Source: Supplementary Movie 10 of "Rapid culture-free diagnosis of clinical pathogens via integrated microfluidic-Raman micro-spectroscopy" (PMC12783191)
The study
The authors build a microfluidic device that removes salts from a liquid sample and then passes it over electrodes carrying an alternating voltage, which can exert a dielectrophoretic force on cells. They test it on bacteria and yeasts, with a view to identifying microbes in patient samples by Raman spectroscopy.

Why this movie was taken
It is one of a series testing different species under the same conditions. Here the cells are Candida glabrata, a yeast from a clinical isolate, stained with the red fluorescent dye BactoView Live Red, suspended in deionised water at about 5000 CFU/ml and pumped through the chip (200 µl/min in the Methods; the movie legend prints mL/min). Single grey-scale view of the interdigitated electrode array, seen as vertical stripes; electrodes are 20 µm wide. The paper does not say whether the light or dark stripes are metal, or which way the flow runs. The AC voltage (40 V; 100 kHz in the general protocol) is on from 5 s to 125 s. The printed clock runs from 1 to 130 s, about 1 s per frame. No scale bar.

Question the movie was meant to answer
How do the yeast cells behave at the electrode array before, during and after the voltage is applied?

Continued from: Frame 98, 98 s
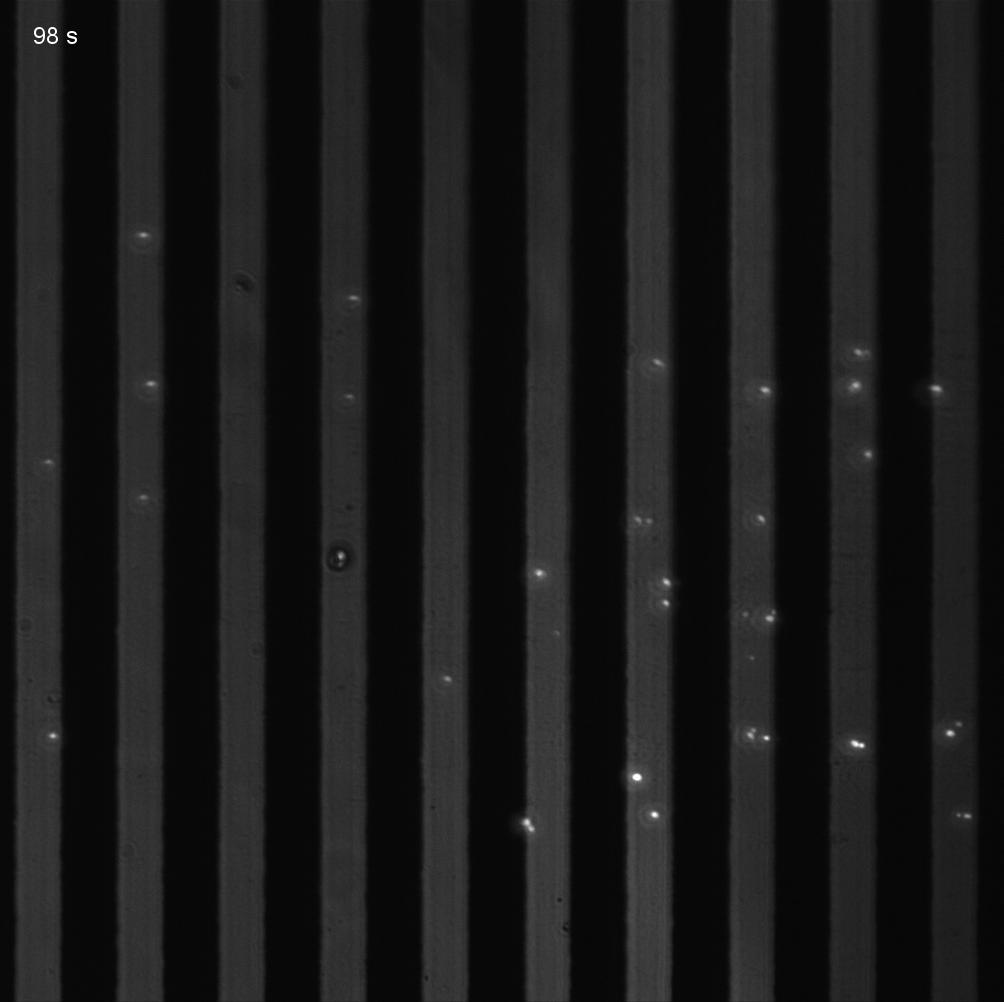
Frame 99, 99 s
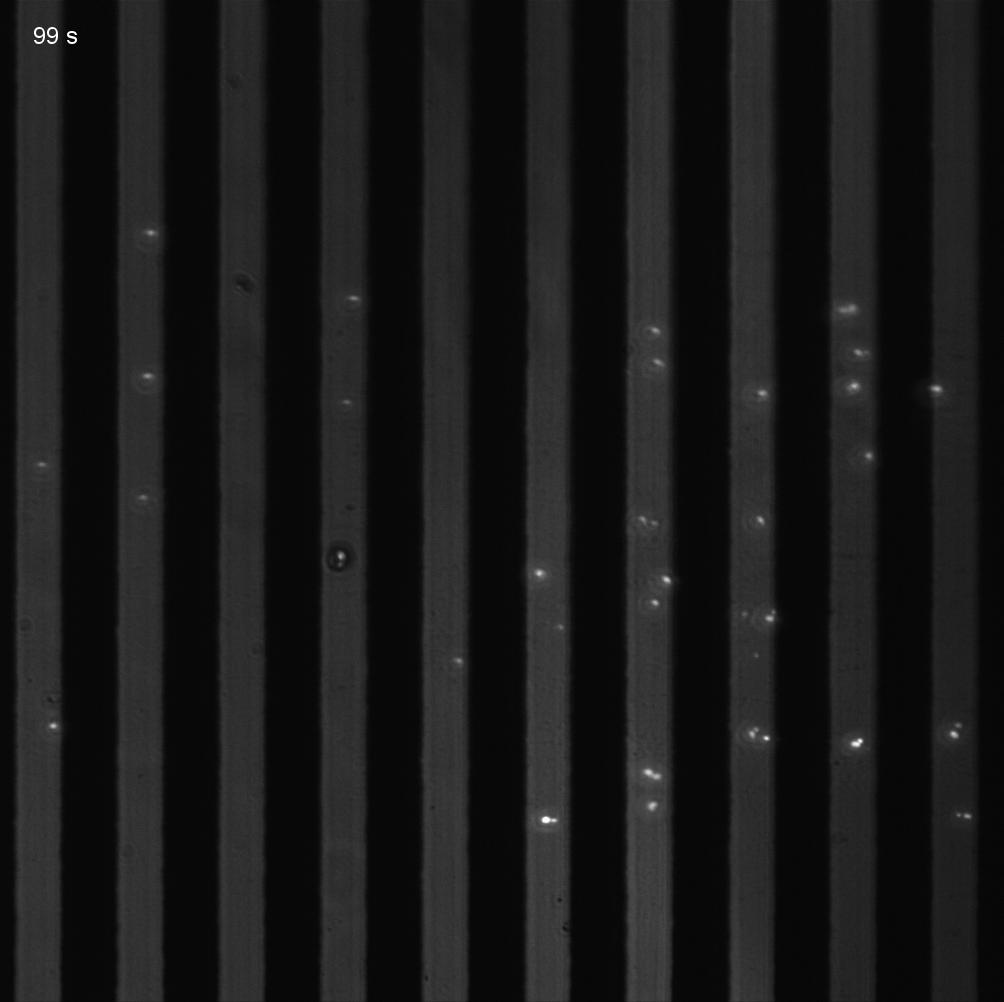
The voltage is still adding yeast, and about half of the held cells shift within this single second, where usually no more than a few do, so trapping confines them without fixing them. Two new arrivals appear: a cell beside one held inside its stripe, and a two-lobed pair or budding cell lying across another stripe, as dipole alignment predicts. Each is seen only once, so neither is certain to be captured.

Most movers slide the same way along their stripes, one by about half a stripe width while nearing an edge, but a few go the opposite way and others stay put. Because the jump is simultaneous across the array and comes during a bunch of arrivals, a brief surge of flow is a likely shared cause; a flicker of the field is possible too. Local field-driven flow and uneven adhesion would explain the different responses.

The oblique edge cluster now appears as a cross-stripe pair further inside, with its total brightness hardly changed, so the same cells probably turned and moved inward. The bright cell on the next stripe appears two-lobed without becoming brighter, so movement or turning is likelier than a new partner. Both newcomer positions remain occupied nearby, favouring capture. One member of the gap-keeping edge pair also moves inward, so any dipole repulsion does not fix their arrangement.

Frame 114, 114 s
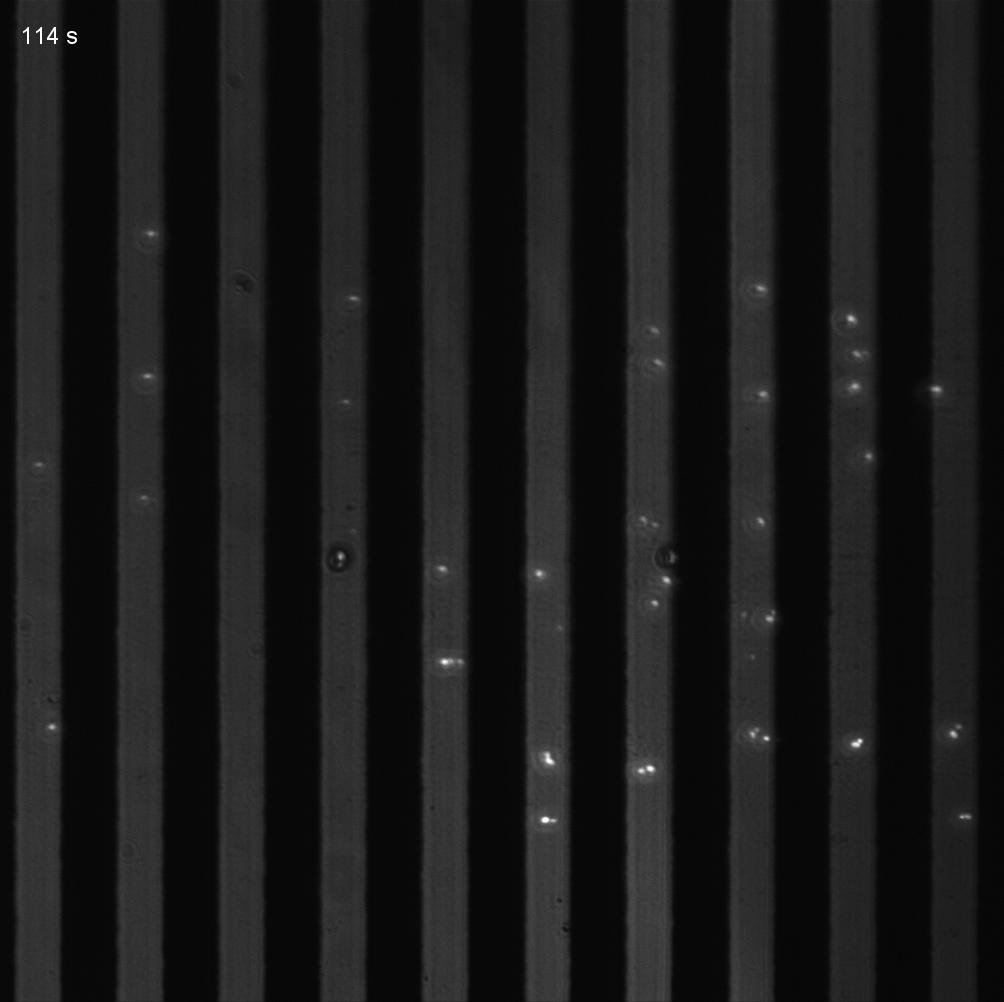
The voltage continues to collect yeast in bunches, and one captured group becomes ordered. At 100 s two newcomers on the stripe that held a single faint particle are smeared along it, still moving; by 101 s a bright cell and a bright clump have stopped there, all in the direction earlier arrivals slid, which suggests drag along the stripes. Another cell lodges two or three stripes away; the next clear yeast arrival is a two-lobed pair or budding cell at 114 s. The bright clump first lies obliquely beside the faint particle, draws alongside by 104 s and lines up with it across the stripe by 111 s. This is the clearest support yet for induced dipoles pulling neighbours into a chain along the field, although drag could have helped bring them together. Its companion instead creeps away along the stripe in steps, so it remains loosely held.

One cell counted as probably captured at 99 s is no longer separate at 100 s. The bright cell beside it has become a pair about as bright as the two together, so it almost certainly joined its neighbour and was not lost. The two-lobed newcomer of 99 s is now one compact spot, so motion blur probably mimicked the second lobe.

A second dark-rimmed body at 114 s may be a bubble or debris.

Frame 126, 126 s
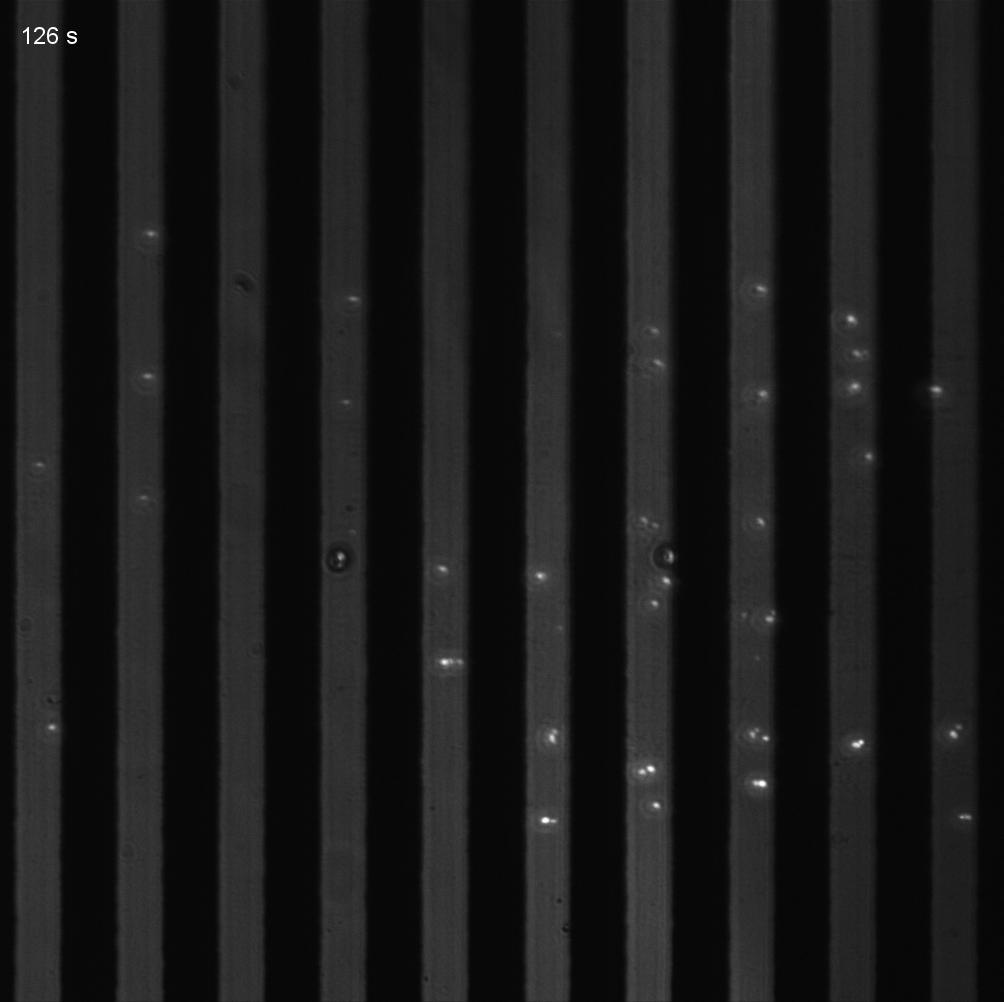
The field captures a last bunch of yeast before it is switched off at 125 s, and the captured cells have not yet let go at 126 s. At 119 s a single cell and a bright clump are smeared along or obliquely to neighbouring stripes as they slow, sliding the same way as earlier arrivals; by 120 s both have stopped. The clump first lies obliquely, then lies across its stripe by 124 s, again as induced dipoles would align it. The two-lobed newcomer of 114 s instead slides about half a stripe width along its stripe by 115 s, then holds its position while its orientation wavers, so it was not firmly attached on arrival.

At 126 s the captured cells are still in place, and the pairs and chain still lie across their stripes. Dielectrophoresis alone should let them go once the field ends, so either the field has only just stopped or is still on, which the one-second clock cannot exclude, or wall adhesion and cell–cell contact briefly hold them. The unchanged cross-stripe order favours a field that is still acting. The remaining seconds are the real test of release.

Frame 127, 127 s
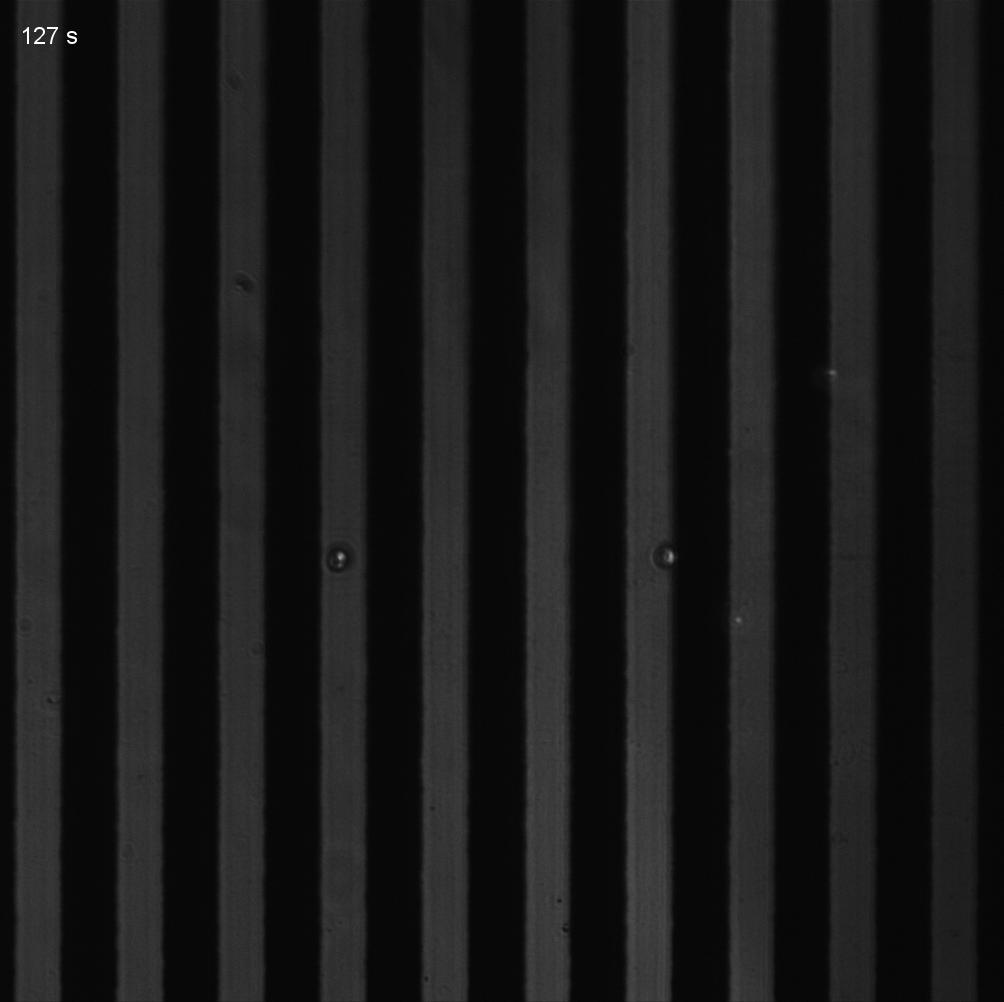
The yeast are released almost all at once, showing that the field, not firm adhesion, was holding them. Between 126 and 127 s nearly every captured cell, pair and chain leaves the array. Without induced dipoles the inward pull vanishes, and flow probably sweeps the cells away faster than this frame rate can follow, so neither the flow direction nor whether clumps broke apart is visible. In the companion Candida albicans and Candida parapsilosis movies, with the same stated timing, most captured cells leave between 125 and 126 s, so the field here was probably still on, or only just off, one second earlier. The dark-rimmed bodies stay in place and in focus, so a focus shift cannot explain the loss; their indifference to the field also favours attached bubbles or debris.

Two faint spots remain. One lies close to where a faint particle was held and is probably weakly stuck; the other, at a stripe edge, matches no earlier position but is compact and unstreaked, so it has probably also lodged there.

Even the spot held before the voltage has gone. It had already crept during the voltage, so its attachment was weak.

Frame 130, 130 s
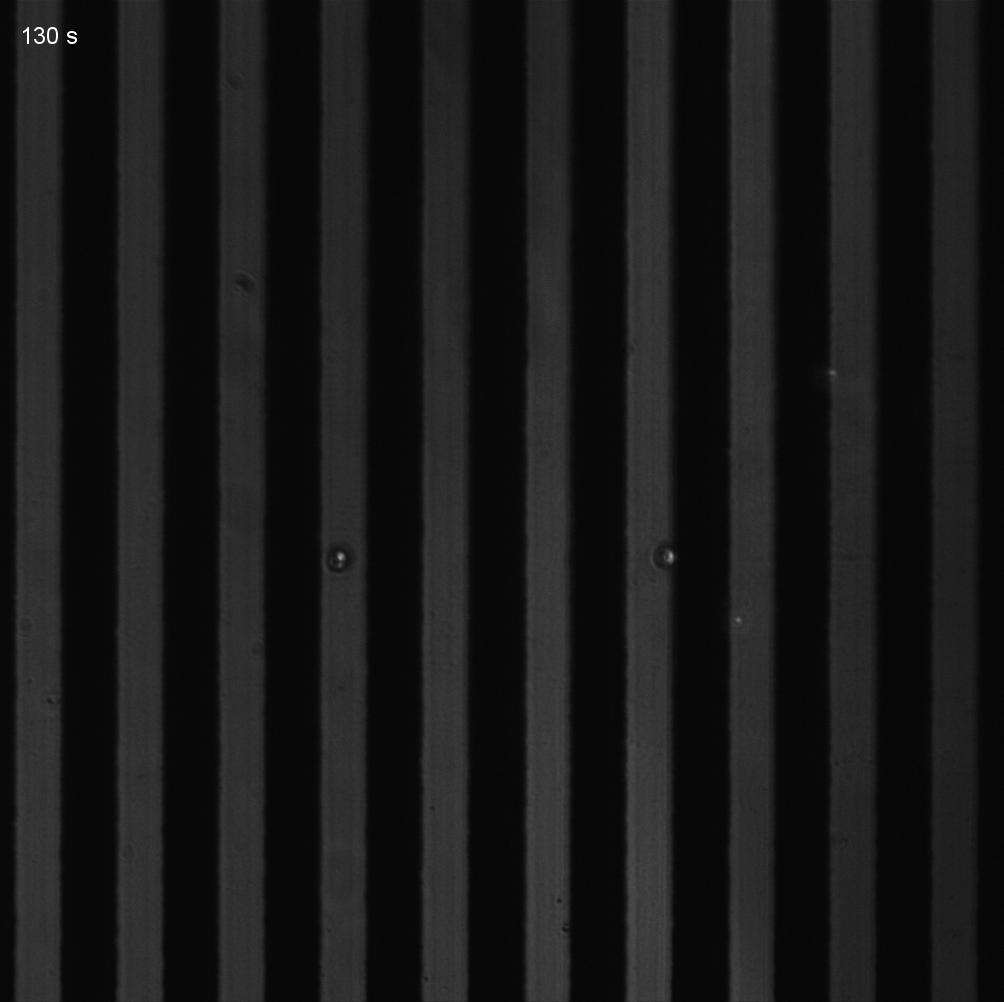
With the field off, the yeast neither return nor collect again, so the release at 127 s is lasting over the three seconds left. No new cell stops on the array through 130 s. Yeast probably still pass through, too fast or too far out of focus to see, but so short a wait is weak evidence because arrivals also paused for several seconds while the voltage was on.

The two faint spots keep their positions throughout, so both are probably stuck, perhaps small cells, fragments or debris that touched the surface during release.

Overall, the array goes from nearly empty, to gradually filled under voltage, to nearly empty again. This supports reversible, field-dependent trapping with little lasting adhesion. Positive dielectrophoresis remains the likeliest force, although cells held inside stripes leave its details unsettled, and the movie does not test viability.

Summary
An intact *Candida glabrata* cell encloses ion-rich cytoplasm in an insulating membrane. In deionised water, an AC field probably polarises it more strongly than the medium, pulling it toward stronger field against drag; other work saw live yeast in deionised water attracted from about 100 kHz upward (PMC8001765). At 1–5 s, with no capture yet, the array holds one apparently attached cell or clump. From 6 s, within about a second of switch-on, cells and small clumps stop: about fifteen groups are visible by 43 s and thirty-five to forty by 114–126 s. They lie along stripe edges and inside the lighter stripes, and none clearly leaves. Holding is loose: cells slide, turn and move inward, and at 99 s about half of the held cells jump within one second, during a bunch of arrivals, perhaps in a brief surge of flow. Neighbours often pair across the stripes, as attraction between induced dipoles predicts, and one clump lines up with a faint particle by 111 s. The cells are still held at 126 s but nearly all are gone at 127 s. Two faint spots remain at 130 s, with no recapture.

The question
Before the voltage, yeast do not accumulate (1–5 s). During it, they gather gradually and stay, though with small movements (6–126 s; compare 43, 91 and 114 s). Afterwards, nearly all leave between 126 and 127 s, and none collects through 130 s. The movie therefore answers the question clearly for reversible, voltage-dependent trapping; the extra second before release is probably clock offset, since companion *Candida* movies release between 125 and 126 s. It answers only partly how trapping works: positive dielectrophoresis is the likeliest force, but cells inside stripes and unidentified metal leave the details open. Arrivals caught still moving mostly slide the same way along their stripes (45–48, 100–101, 114–115 and 119–120 s), which suggests drag along the stripes but does not prove the bulk flow direction. Capture efficiency cannot be measured, because passing cells are not seen and cells over the dark stripes may be hidden. The off periods are also short.

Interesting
First, almost no yeast stick after up to two minutes of holding, and even the spot present beforehand disappears. In the companion movies *C. albicans* also leaves almost completely, whereas two captured *C. parapsilosis* spots stay. Low ionic strength may strengthen repulsion between wall and surface, or this isolate may expose few adhesins; in other work, *C. glabrata* adhesion to bare surfaces depends on Epa1, Epa6 and Epa7 and rises when their silencing is lost (PMC6495341). I am confident of the release, but not of its cause. Vary salt, surface coating and holding time, and compare adhesin mutants.

Second, cells pair or chain across stripes, but some doublets turn along them. Induced dipoles probably align cells, while bud shape, drag or wall contact disturbs this; particle chains under dielectrophoresis and flow have been seen to tumble (PMC6187656). I am moderately sure. Track mother–bud pairs, separated singles and beads at high frame rate while varying voltage and frequency.

Third, some cells hold still while others slide, occasionally in opposite directions within the same second. This could reflect differences in size, membrane integrity or height, local field-driven flow, or uneven response to a surge. The movement is clear; a physiological cause is speculative. Record flow rate and voltage alongside the movie, add a membrane-integrity dye, tracer beads and height-resolved imaging, and compare live with heat-killed cells.

